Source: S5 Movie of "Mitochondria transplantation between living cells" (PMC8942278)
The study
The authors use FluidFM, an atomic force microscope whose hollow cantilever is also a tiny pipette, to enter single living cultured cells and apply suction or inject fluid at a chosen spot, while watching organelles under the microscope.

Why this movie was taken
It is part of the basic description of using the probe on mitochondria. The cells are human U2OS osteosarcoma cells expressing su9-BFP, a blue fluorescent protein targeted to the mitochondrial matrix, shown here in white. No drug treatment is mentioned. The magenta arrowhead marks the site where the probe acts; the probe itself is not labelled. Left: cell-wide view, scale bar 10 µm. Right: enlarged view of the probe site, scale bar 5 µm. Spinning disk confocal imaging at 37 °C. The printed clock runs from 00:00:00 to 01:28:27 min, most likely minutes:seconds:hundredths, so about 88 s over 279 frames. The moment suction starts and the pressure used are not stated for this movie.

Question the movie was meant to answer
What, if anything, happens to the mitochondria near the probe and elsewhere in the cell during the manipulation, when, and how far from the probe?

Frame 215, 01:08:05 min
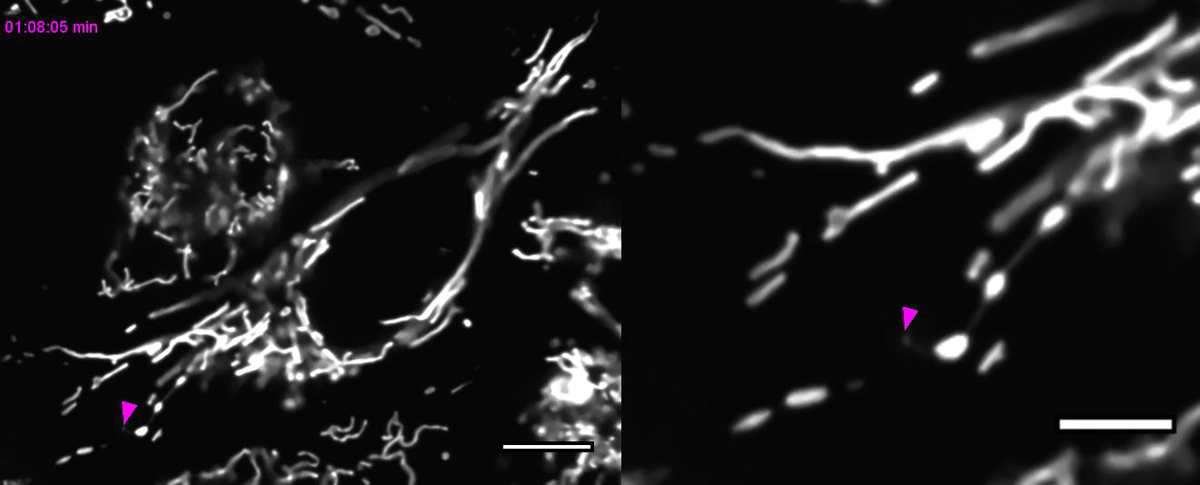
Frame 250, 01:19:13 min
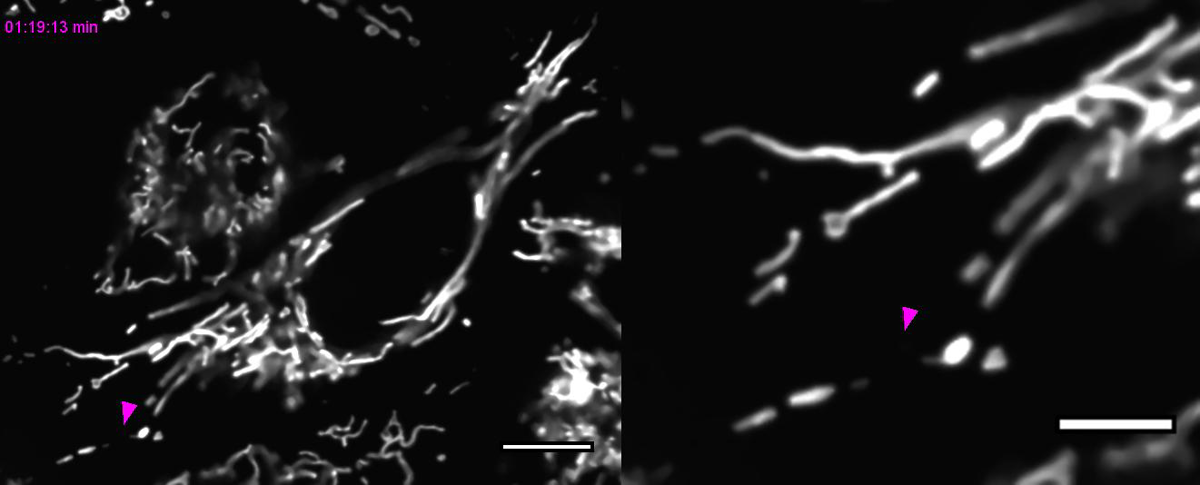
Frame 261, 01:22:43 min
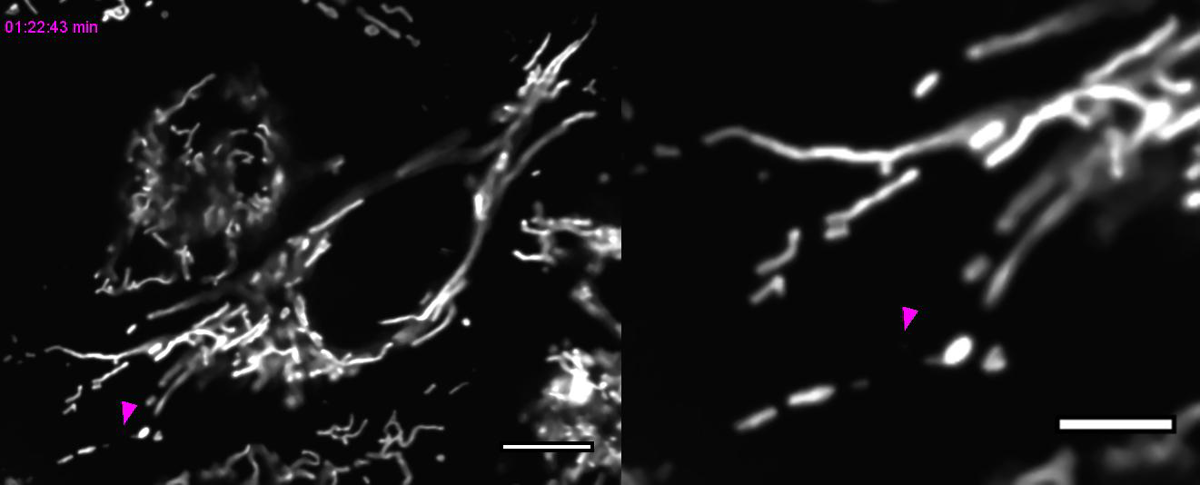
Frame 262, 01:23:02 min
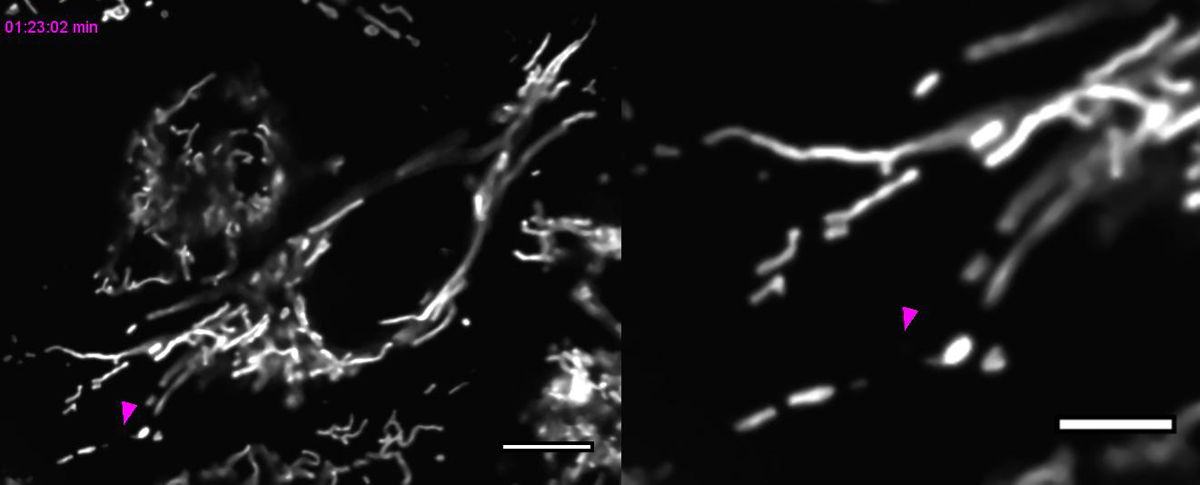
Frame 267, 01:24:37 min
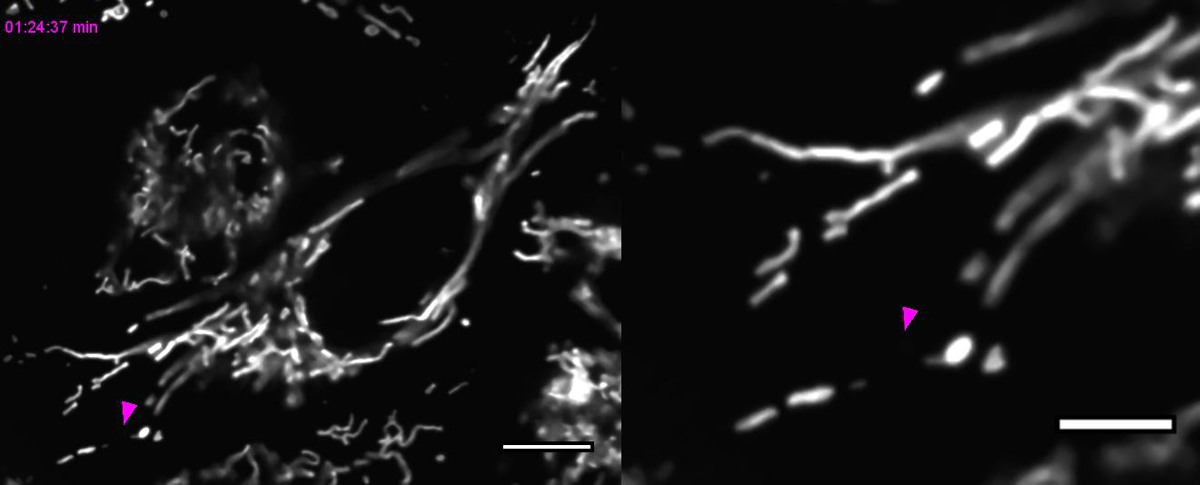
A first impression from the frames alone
Pearling reverses within seconds once the thread parts, but only on the side still connected to the network. Seen: the string of beads forms in roughly 1 s at about 49 s and holds for about 20 s. When the matrix thread parts at about 69 s, the two network-side beads spread into spindles and merge into a smooth tapering tubule over about 8 s. The new end hardly retracts. The tip-side fragments and the surviving middle bead stay compact to the end. Inference: tension sustained the beads, and its release let matrix flow back. Recovery several times slower than onset suggests viscous refilling, and may need a connected membrane and matrix reservoir. A lasting calcium or osmotic cause fits the timing poorly, although calcium was not imaged.

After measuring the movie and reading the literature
Beaded mitochondrion smooths out when the pull ends
A mitochondrial tube pulled into beads by a suction probe smooths back into a tube around the time its connecting thread breaks, as the authors already report, and in one second movie a piece that looks cut off from the network does the same.

When the probe pulls on this mitochondrion, the tube breaks into beads joined by faint threads. Does the beading reverse when the thread parts, and only on the side still attached to the network? Three things needed to settle the cause are missing: the pressure record, a tension or calcium readout in this cell, and more fragments.

The reversal is real, in one event. Thread brightness between the two network-side beads drops about tenfold within roughly 20 frames of frame 155, stays low until about frame 200, and climbs steeply once the neighbouring thread parts at frame 218. The beads become spindles and merge into a tapering tubule; the free end retracts about 1 µm. Defocus exaggerates later dimming, but the tubule is clear after refocusing.

Three details go against the first reading. Refilling starts before the break, with brightness rising from about 20 to 33 units while the probe-site bead is taken up, then about four times faster at the break. That meets one of the reader's refutation conditions, although gradual loss of tension would produce it. The thread refills nearly as fast as it emptied (tau 1.3 against 1.1 clock-seconds). And the three isolated pieces, though none re-tubulates, are not frozen: the middle bead elongates and a tip fragment lengthens by about 11%.

The need for a connected network is weakened by sister movie S6. There one of one measured segments smooths again, matrix variation going from 0.78 to 0.21 in about 30 s, after both its ends look parted. This is a single segment, a hidden tether is possible, and its recovery starts about when the first end parts, close to the authors' pressure-off panel. So rupture and suction-off are not separated. S7 shows partial recovery; S4 shows none in the frames viewed. The paper's remark that transplanted spheres became tubules only on fusing with the host network favours the reader's idea.

The authors already report the main result: 'the remainder of the tubular structure relaxed and recovered'. S5A Fig draws it, S6C Fig shows it at zero pressure under thapsigargin, and Fig 2E's last panel shows this very tubule recovered. A 2026 review treats reversal as common.

Fig 2E's time labels run about five to six times faster than the printed clock, so absolute rates here are unsafe. What remains is the refill time course of one event, and an untested hunch that joined beads re-tubulate while single beads stay compact.

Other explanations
1. Network connection or matrix reservoir needed (about 15%). For: S5, 1 of 1 connected stretch recovered and 0 of 3 isolated pieces did; the source text says transplanted spheres became tubules exclusively in the context of fusion to the host network. Against: 1 of 1 measured detached S6 segment recovered, and S5 isolated pieces lengthen slightly.
2. Calcium or osmotic pulse that decays (about 5%). For: calcium was not imaged in this cell. Against: refill accelerates at the break; the source plots no calcium rise with EGTA and shows reversal at 0 mbar under thapsigargin (S6 Fig).
3. Focus change alone (under 5%). For: real defocus in frames 235-267. Against: main refill is in frames 217-233 and a sharp tubule follows refocus.
4. Suction switched off rather than thread rupture as the release (about 35% as trigger, same mechanism). For: brightening before the break; early recovery in S6; pressure is set to 0 before retraction. Against: sharp acceleration exactly at the parting in S5.

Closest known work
Nearest: PMC8942278 (source, opened in passages): same reversal and same cause, reported and drawn. Left as new: only the refill time course in this one event.
PMC13627768 (2026 review, opened in passages): reversal of pearling is common; mechanically induced events occur without detectable calcium rise; un-pearling kinetics should be measured. It cites Landoni et al. and Sturm et al., not opened.
PMC10998583 (opened in passages): pulled thin mitochondrial tubules divide or retract; optogenetic pulling, not suction beading.
PMC5679753 (not opened; abstract listing): mechanical force induces fission; different endpoint.
PMC11617631 (not opened; abstract listing): fission of double-membrane tubes under tension.

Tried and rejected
Recovery several times slower than onset: thread tau 1.3 against 1.1 clock-s; only bead flattening is slower, and it overlaps with defocus. Spliced or duplicated frames: none; frame jumps lie elsewhere. Haze as cause of thread brightening: local background flat. Aspect ratios after frame 268 not relied on, because refocus and bleaching shrink thresholded objects. Bead mass balance not attempted: beads are display-saturated. S7 not quantified: fading and refocus between frames 290 and 300. Calcium not remeasured; S10 opened but not analysed.

